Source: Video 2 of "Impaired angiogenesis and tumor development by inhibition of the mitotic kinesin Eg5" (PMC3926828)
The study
The authors ask whether mitotic kinesins, motor proteins that act on microtubules, have a role in blood vessel growth. They apply chemical inhibitors of the kinesins Eg5 (KIF11) and Mklp2 (KIF20A) to cultured endothelial cells, aortic rings, embryos and experimental tumours.

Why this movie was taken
It belongs to an in vitro angiogenesis assay in which human umbilical vein endothelial cells (HUVECs) are plated on matrigel. This file is probably the solvent-treated culture, filmed for comparison with a culture given the Eg5 inhibitor ispinesib (used at 5 or 10 µM in this assay). It is a single greyscale transmitted-light view; no fluorescent marker is used. The printed acquisition clock runs from 0:01:31 to about 15:02 (hours:minutes), in 182 frames, so about 5 min per frame. No scale bar is visible.

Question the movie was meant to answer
How do the endothelial cells behave and arrange themselves on matrigel over about 15 h in this culture, as a reference for inhibitor-treated cells?

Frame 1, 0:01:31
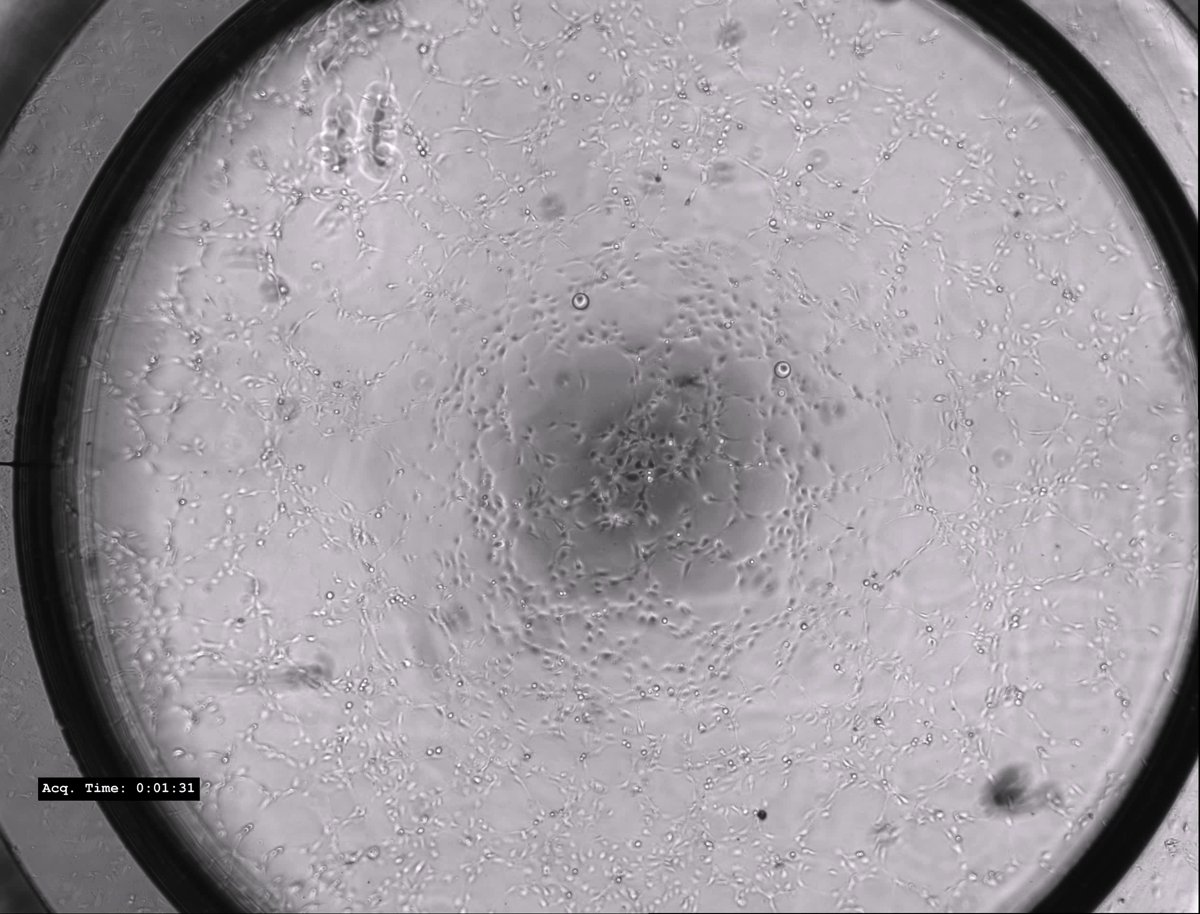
The endothelial cells here are already leaving the single-cell state and sorting into cords. HUVECs, which line the umbilical vein, sit on matrigel, a soft basement-membrane gel rich in laminin and collagen IV. In other work on this assay, cells grip the gel through integrins and pull on it with actomyosin; the strained matrix and secreted cues such as VEGF guide neighbours toward each other, and microtubules help keep elongating cells polarised. Cords form within hours, largely by migration and shape change rather than division. That makes the assay useful for an Eg5 inhibitor: Eg5 is best known for separating spindle poles in mitosis, so a defect here could point to a role outside division. This culture is probably the solvent control.

Many cells have attached and stretched into spindles, and short chains of them border rounded, cell-free patches, most clearly around the centre of the well, where a denser cluster sends out processes. Others remain small, round and bright, either not yet spread, poorly attached or dying. Since spreading and alignment take time, plating probably preceded clock zero by an hour or more. The network is still immature: its strands are thin, often broken, and many cells lie outside them. The central shading probably reflects a curved gel or liquid surface, not cell density.

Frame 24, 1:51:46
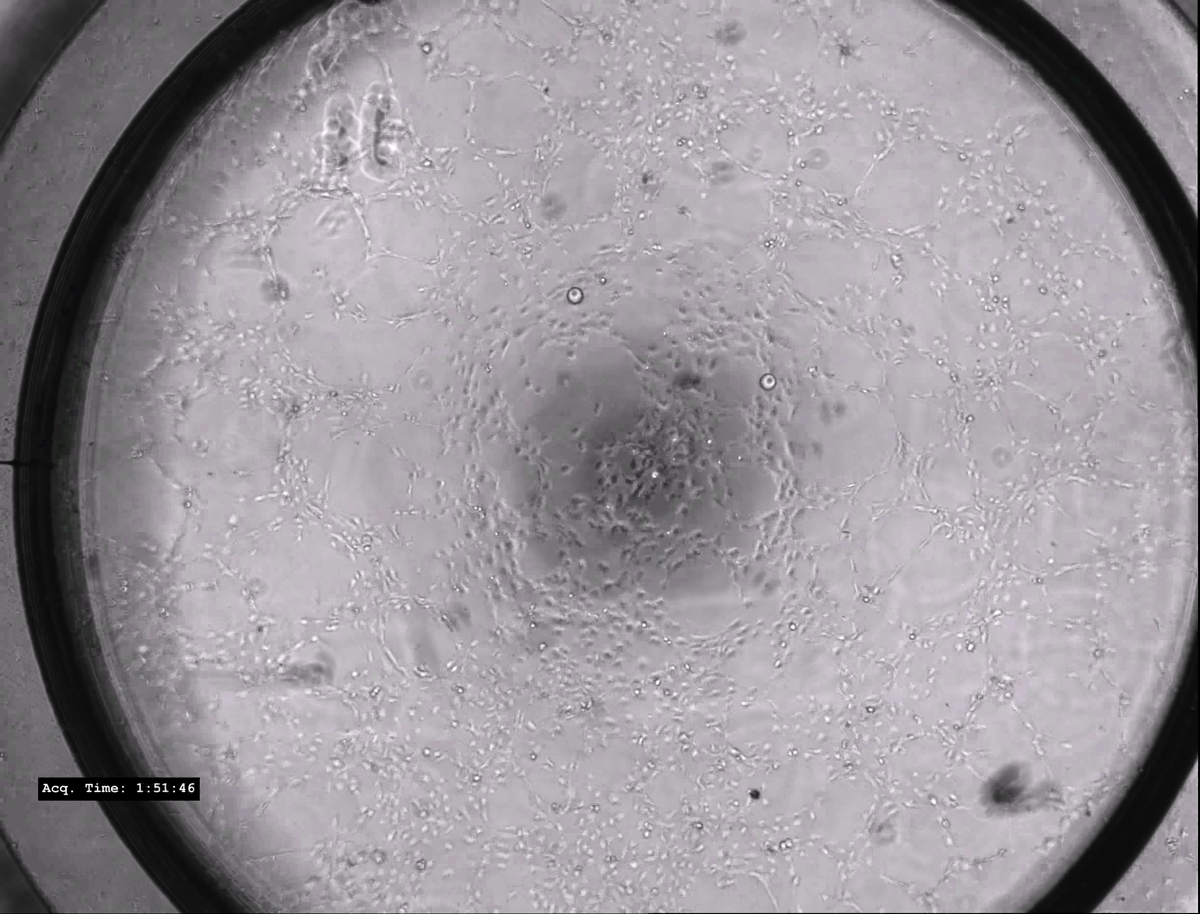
The endothelial cells now give up much of their first, thin network. Across the well, long spindle cells shorten and the fine chains joining them break into separate short cells, so bright cell segments become about a third more numerous. Contacts made early were probably weak, with few junctions and little anchorage, and failed as the cells began to pull; a response to a change of temperature or medium could also make cells retract.

A few links survive. Between the centre and the well wall, a fork-shaped group of cells already hangs from the border of a large patch at the start. Within about 40 min one arm thickens and reaches cells across the gap, and it then persists, perhaps held by VE-cadherin junctions, while cells along the patch's opposite border become a looser, more broken chain. Beside another patch, cells bunch into a denser band.

In the centre, the dense cluster loses much of its web of processes; its cells look shorter and more separate, and some small patches merge. Under two hours is short for HUVEC proliferation, so shape change and migration probably account for most of this.

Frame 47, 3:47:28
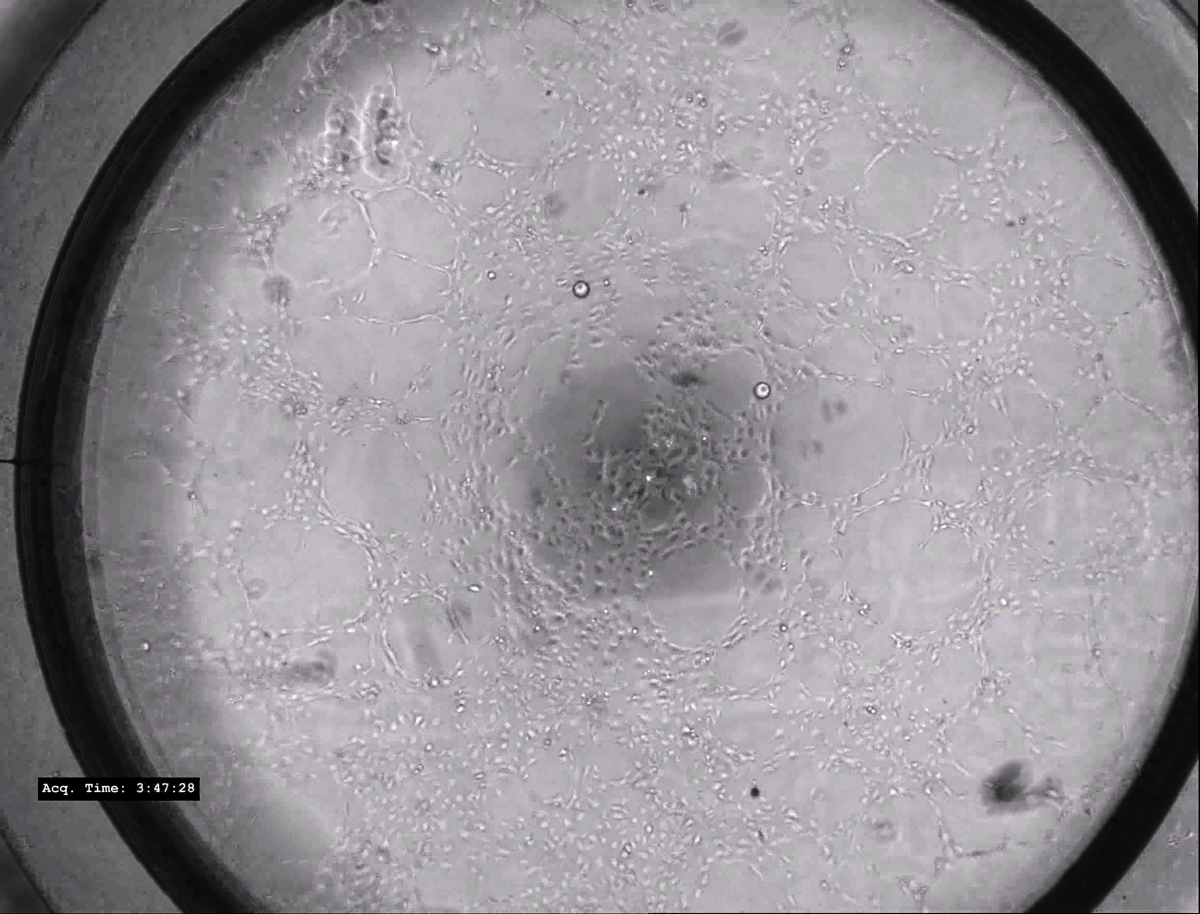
The endothelial cells are now consolidating their network: scattered neighbours join into shared borders, and the cell-free patches become rounder and better enclosed. Between the centre and the well wall, cells that formed a loose diagonal group gradually align end to end into a curved cord around the centre-facing side of a patch, most continuous by the end of the interval. Similar arcs now bound patches below the cluster and toward the opposite wall. Rounding of this kind fits cords under tension, with cells probably pulling on one another and the gel through actomyosin while junctions hold them together; directed migration along the border could contribute too.

The forked strand noted earlier persists and looks sturdier, so some early links do last. In the central cluster, cells gather into denser groups and short chains, partly reversing the earlier loosening. Far from the centre, many short cells remain unaligned, so organisation is uneven, perhaps reflecting local cell density or gel thickness.

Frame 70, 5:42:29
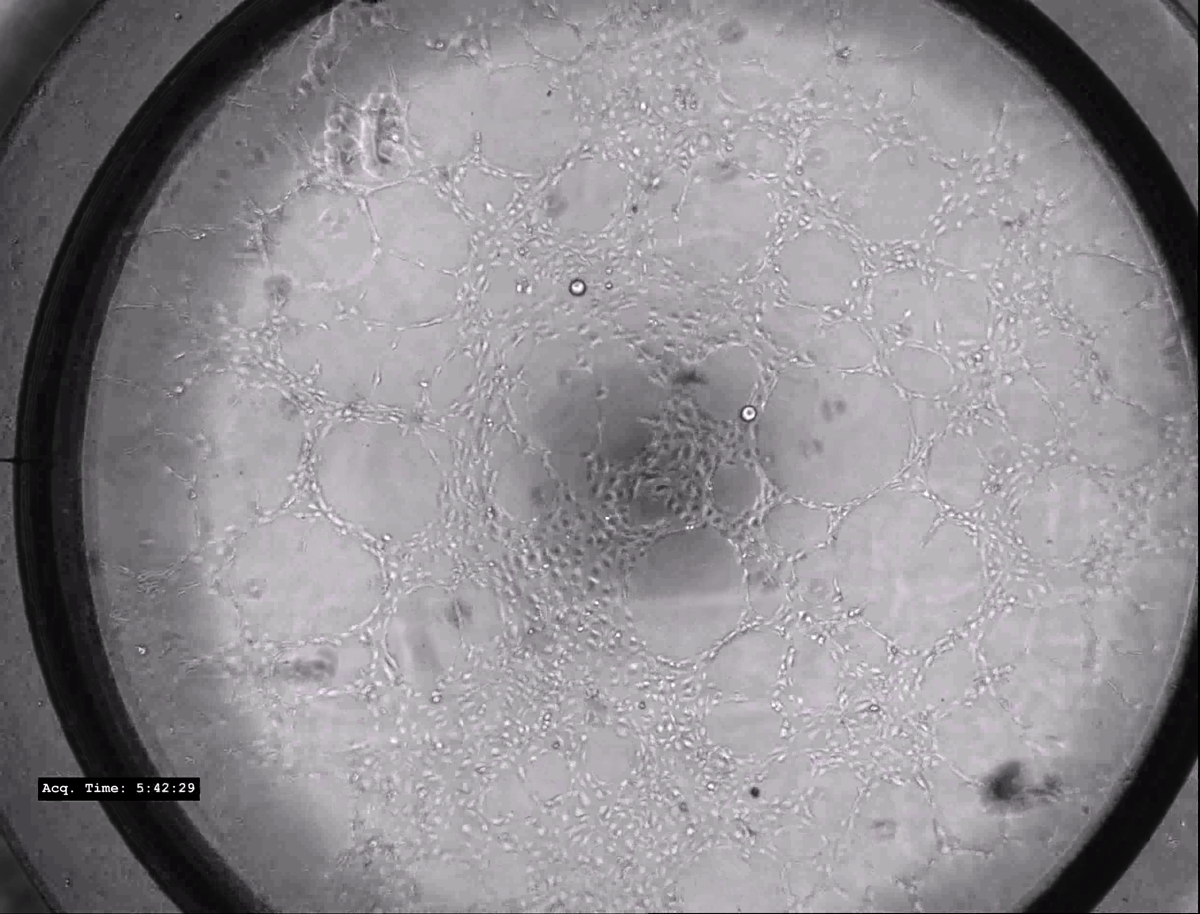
The endothelial cells are now closing part of their network: broken chains join into continuous cords, and several large mid-zone patches gain smoother, rounder borders. In the patch between the centre and the wall opposite the forked strand, the centre-facing arc and its neighbours fuse first, the flank thickens into a band several cells wide, and a long, stretched cell helps bridge the lower edge. A gap flanked by free stubs remains where this patch faces the opening below the central cluster, so its border is not complete. Around the forked strand the reverse happens: one arm thins and the cord below it frays into separate cells, so thin links with few neighbours are already failing.

The central cluster behaves differently: round openings appear or sharpen within and beside it as cells withdraw to their rims, and the one below it enlarges by more than half. Smaller clearings also begin in the crowded, previously disordered zone below. Actomyosin tension along junction-linked cells, with gel compaction, probably drives both; directed migration could add to it. Early crowding thus seems to delay patterning rather than prevent it. Divisions cannot be resolved at this scale, but recruitment of existing cells is enough to explain the change.

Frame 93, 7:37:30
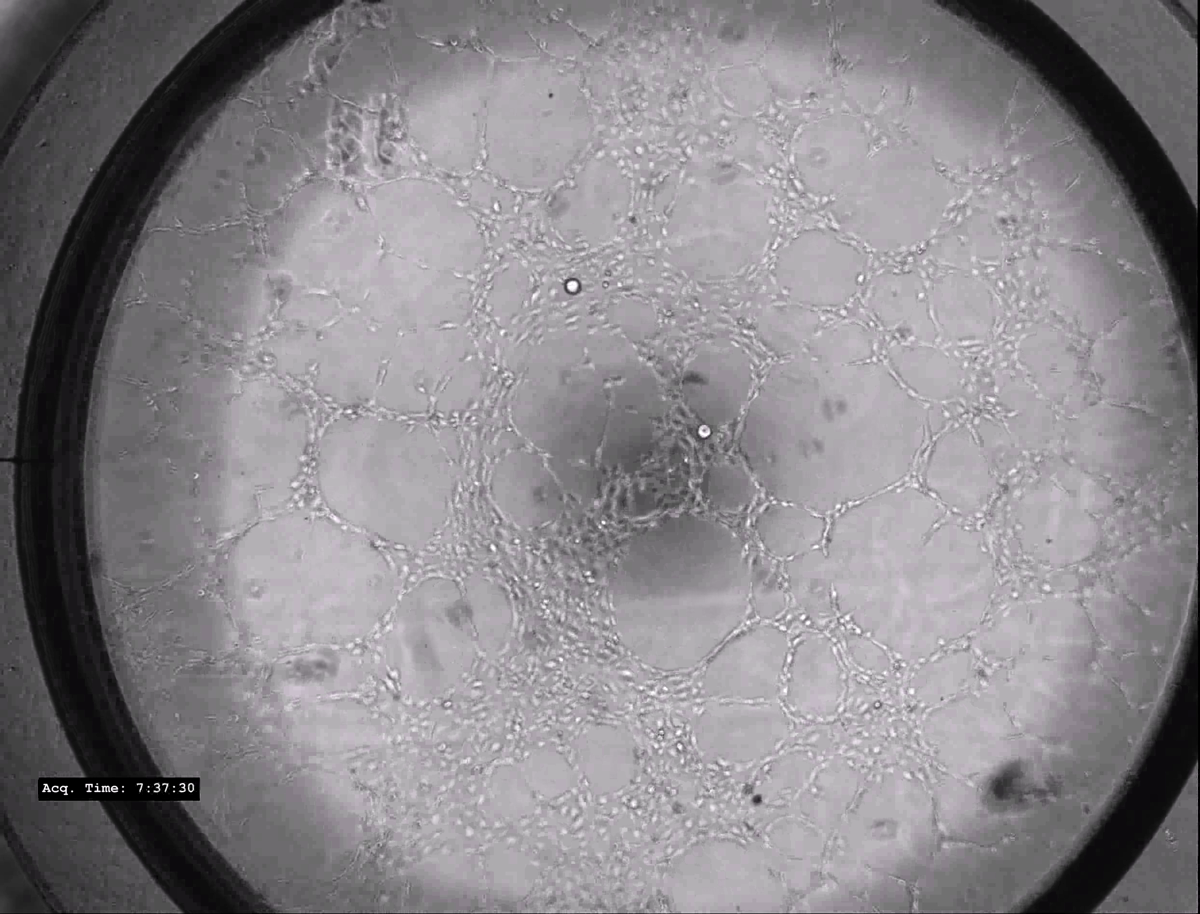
The endothelial cells now coarsen their network: while cords thicken at some borders, weaker links fail and neighbouring patches merge. The clearest gain is in the mid-zone beside the large patch described last time, where cells that lay scattered between patches draw into a small ring with borders one to several cells wide. It is recognisable within about the first hour, then keeps its shape. Clearings in the crowded zone below the cluster also widen as cells gather at their rims.

Toward the opposite wall, thin strands disappear or break, leaving larger openings and short stubs projecting from the surviving cord. Earlier links are therefore not permanent; cords holding several cells probably share tension across more junctions and anchorage points. The central cluster meanwhile condenses from a crowded mesh into fewer, thicker strands, consistent with actomyosin contraction, perhaps with some cell loss. Broad bands beside it remain many cells wide, so redistribution of existing cells is still incomplete.

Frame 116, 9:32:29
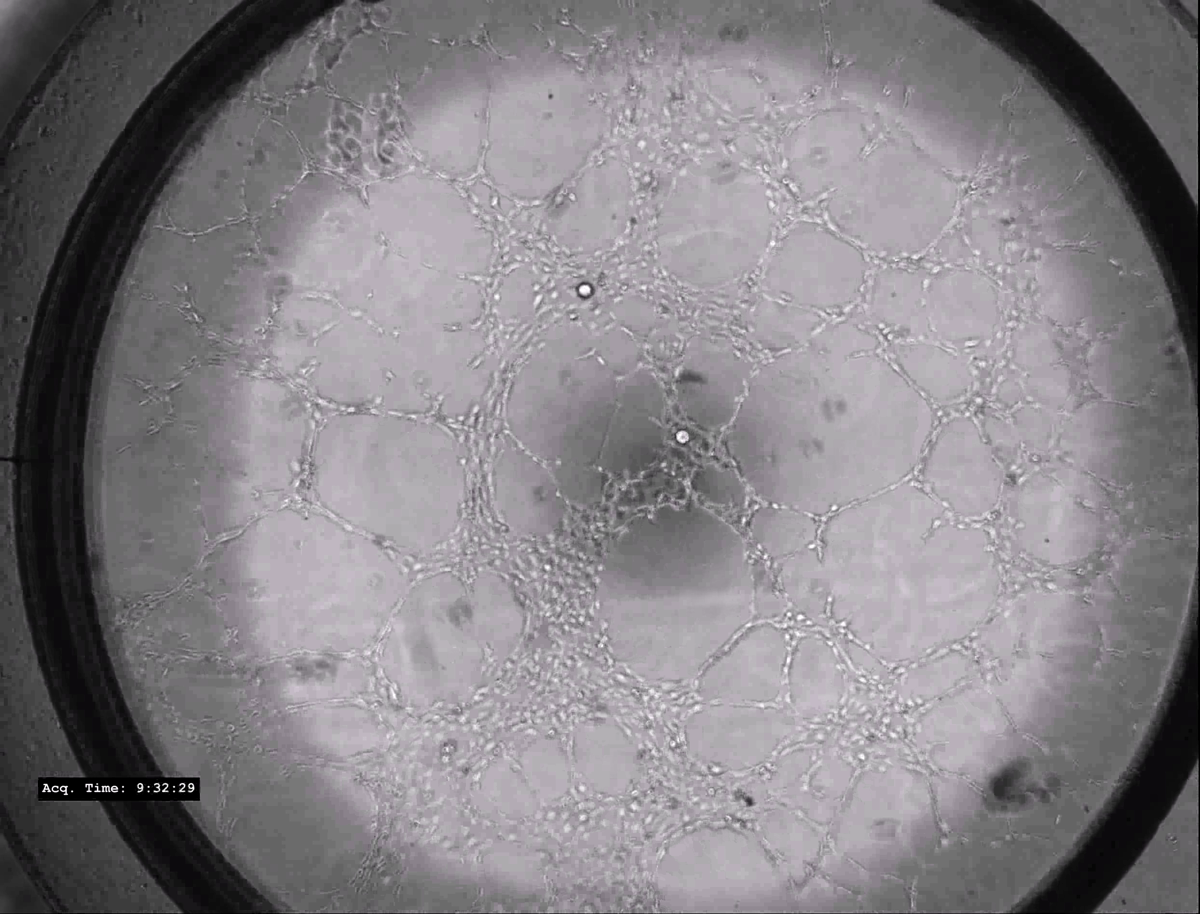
The endothelial cells are now condensing their network into thicker cords and many-celled nodes, so it becomes simpler more than it grows. Beside the small ring, cells gradually draw into a dense, star-shaped node with cords radiating from it. Neighbouring strands come together there, narrowing the gaps between them, and the ring becomes more angular, so its earlier stability was only temporary. Convergence of this kind fits actomyosin pulling through cell junctions and a deformable gel, though migration toward crowded cells could also contribute.

On the other side of the centre, the strand dividing two small patches withdraws to a stub, leaving one larger opening. Several side branches on a nearby cord shorten, while the cord itself stays continuous. The broad band beside the central cluster also tightens into aligned bundles. Elsewhere, stubs and rounded borders persist, so the coarsening is selective. Shading hides whether cells near the wall reorganise as much.

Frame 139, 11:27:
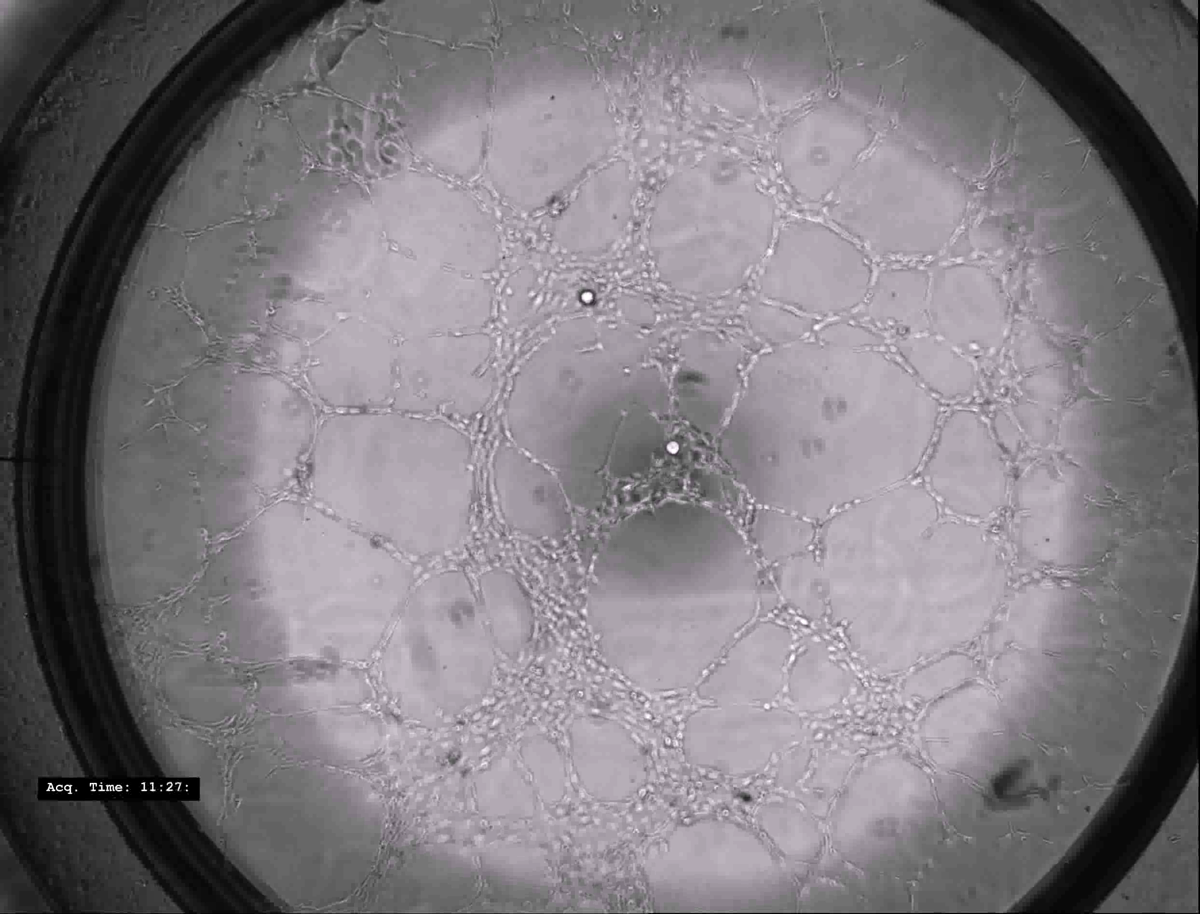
The endothelial cells now mostly hold the network they have built, tightening existing cords and still adding a few links. Around the large patch between the central cluster and the star-shaped node, the same cords persist throughout. Several become straighter and slimmer, meeting at sharper corners, and toward the wall a loose border gradually draws into a straighter cord. Straight strands meeting at angular junctions fit sustained actomyosin tension carried through cell-cell junctions, although cells leaving the cords for the nodes would also thin them.

The central cluster compacts further, and the opening below it gains a smoother, more continuous rim. On the opposite side of the cluster, a faint, broken line of cells becomes a continuous cord, while another strand extends across a patch beside the broad band and partly divides it. Coarsening is therefore not one-way: cells probably still bridge gaps where neighbours lie close. Crowded bands remain many cells wide, so the network is steadier but not finished.

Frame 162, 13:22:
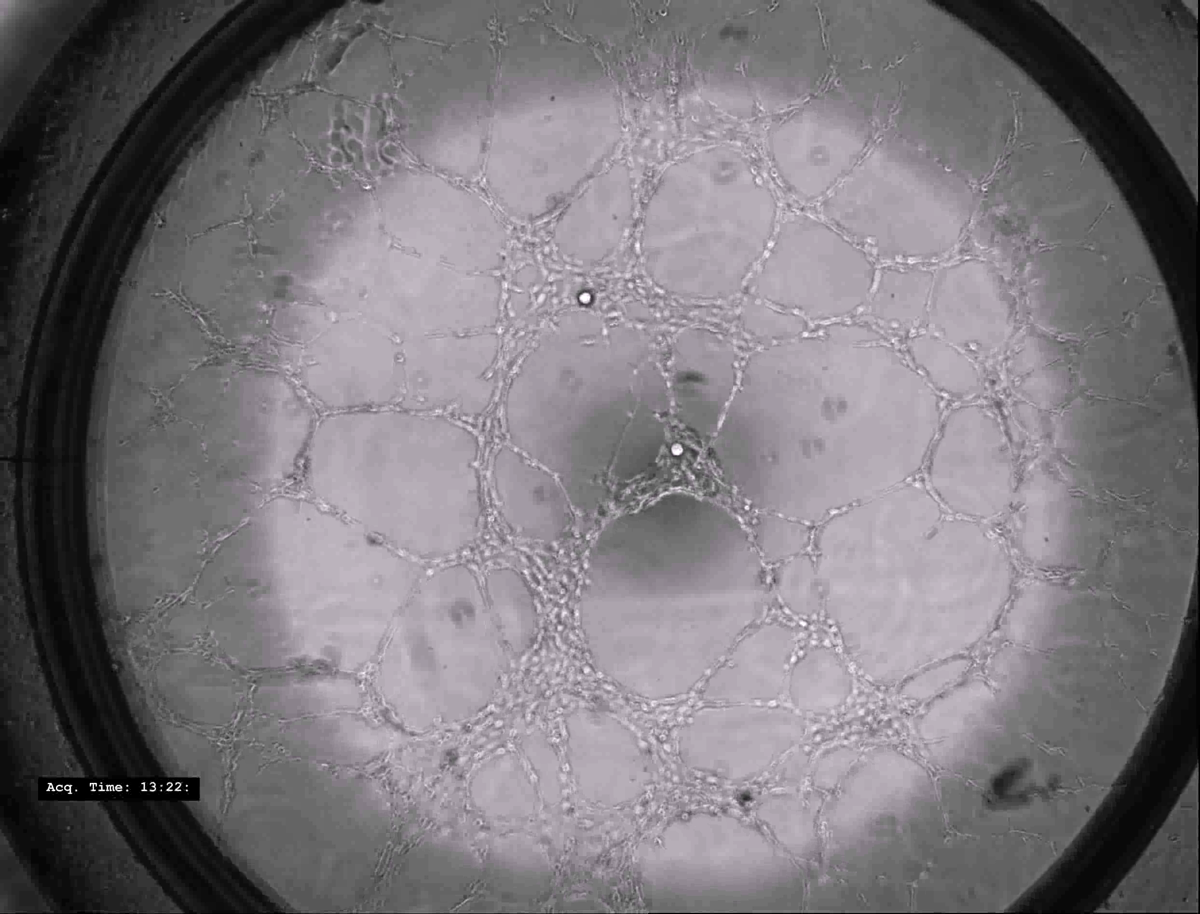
The endothelial cells keep tightening a network whose layout holds: narrow gaps close while already large openings go on widening. Beside the star-shaped node, two cords flanking a small elongated patch draw together until only a slit remains. The neighbouring ring gradually shrinks and rounds as cells pack into its formerly sharp corner. Contraction of cells joined across a corner would zip it shut this way; new contacts formed by migrating cells could do the same. Nearby, a thin link from a short side branch to the adjacent cord, faint at first, becomes clearer rather than failing.

The opening below the central cluster enlarges by about a seventh as the cluster is drawn back from it, so tension is still doing work here and has not come into balance. The crowded zone below also sorts further, with cells gathering into cords around clearer openings, while the broad band beside the cluster becomes more compact. In other work on matrigel, such widening behaves as slow creep of the joined cells and gel under myosin-driven contraction (PMC6834294). There is no widespread breakage, and organisation still changes after 13 h, with existing cells sufficient to explain it.

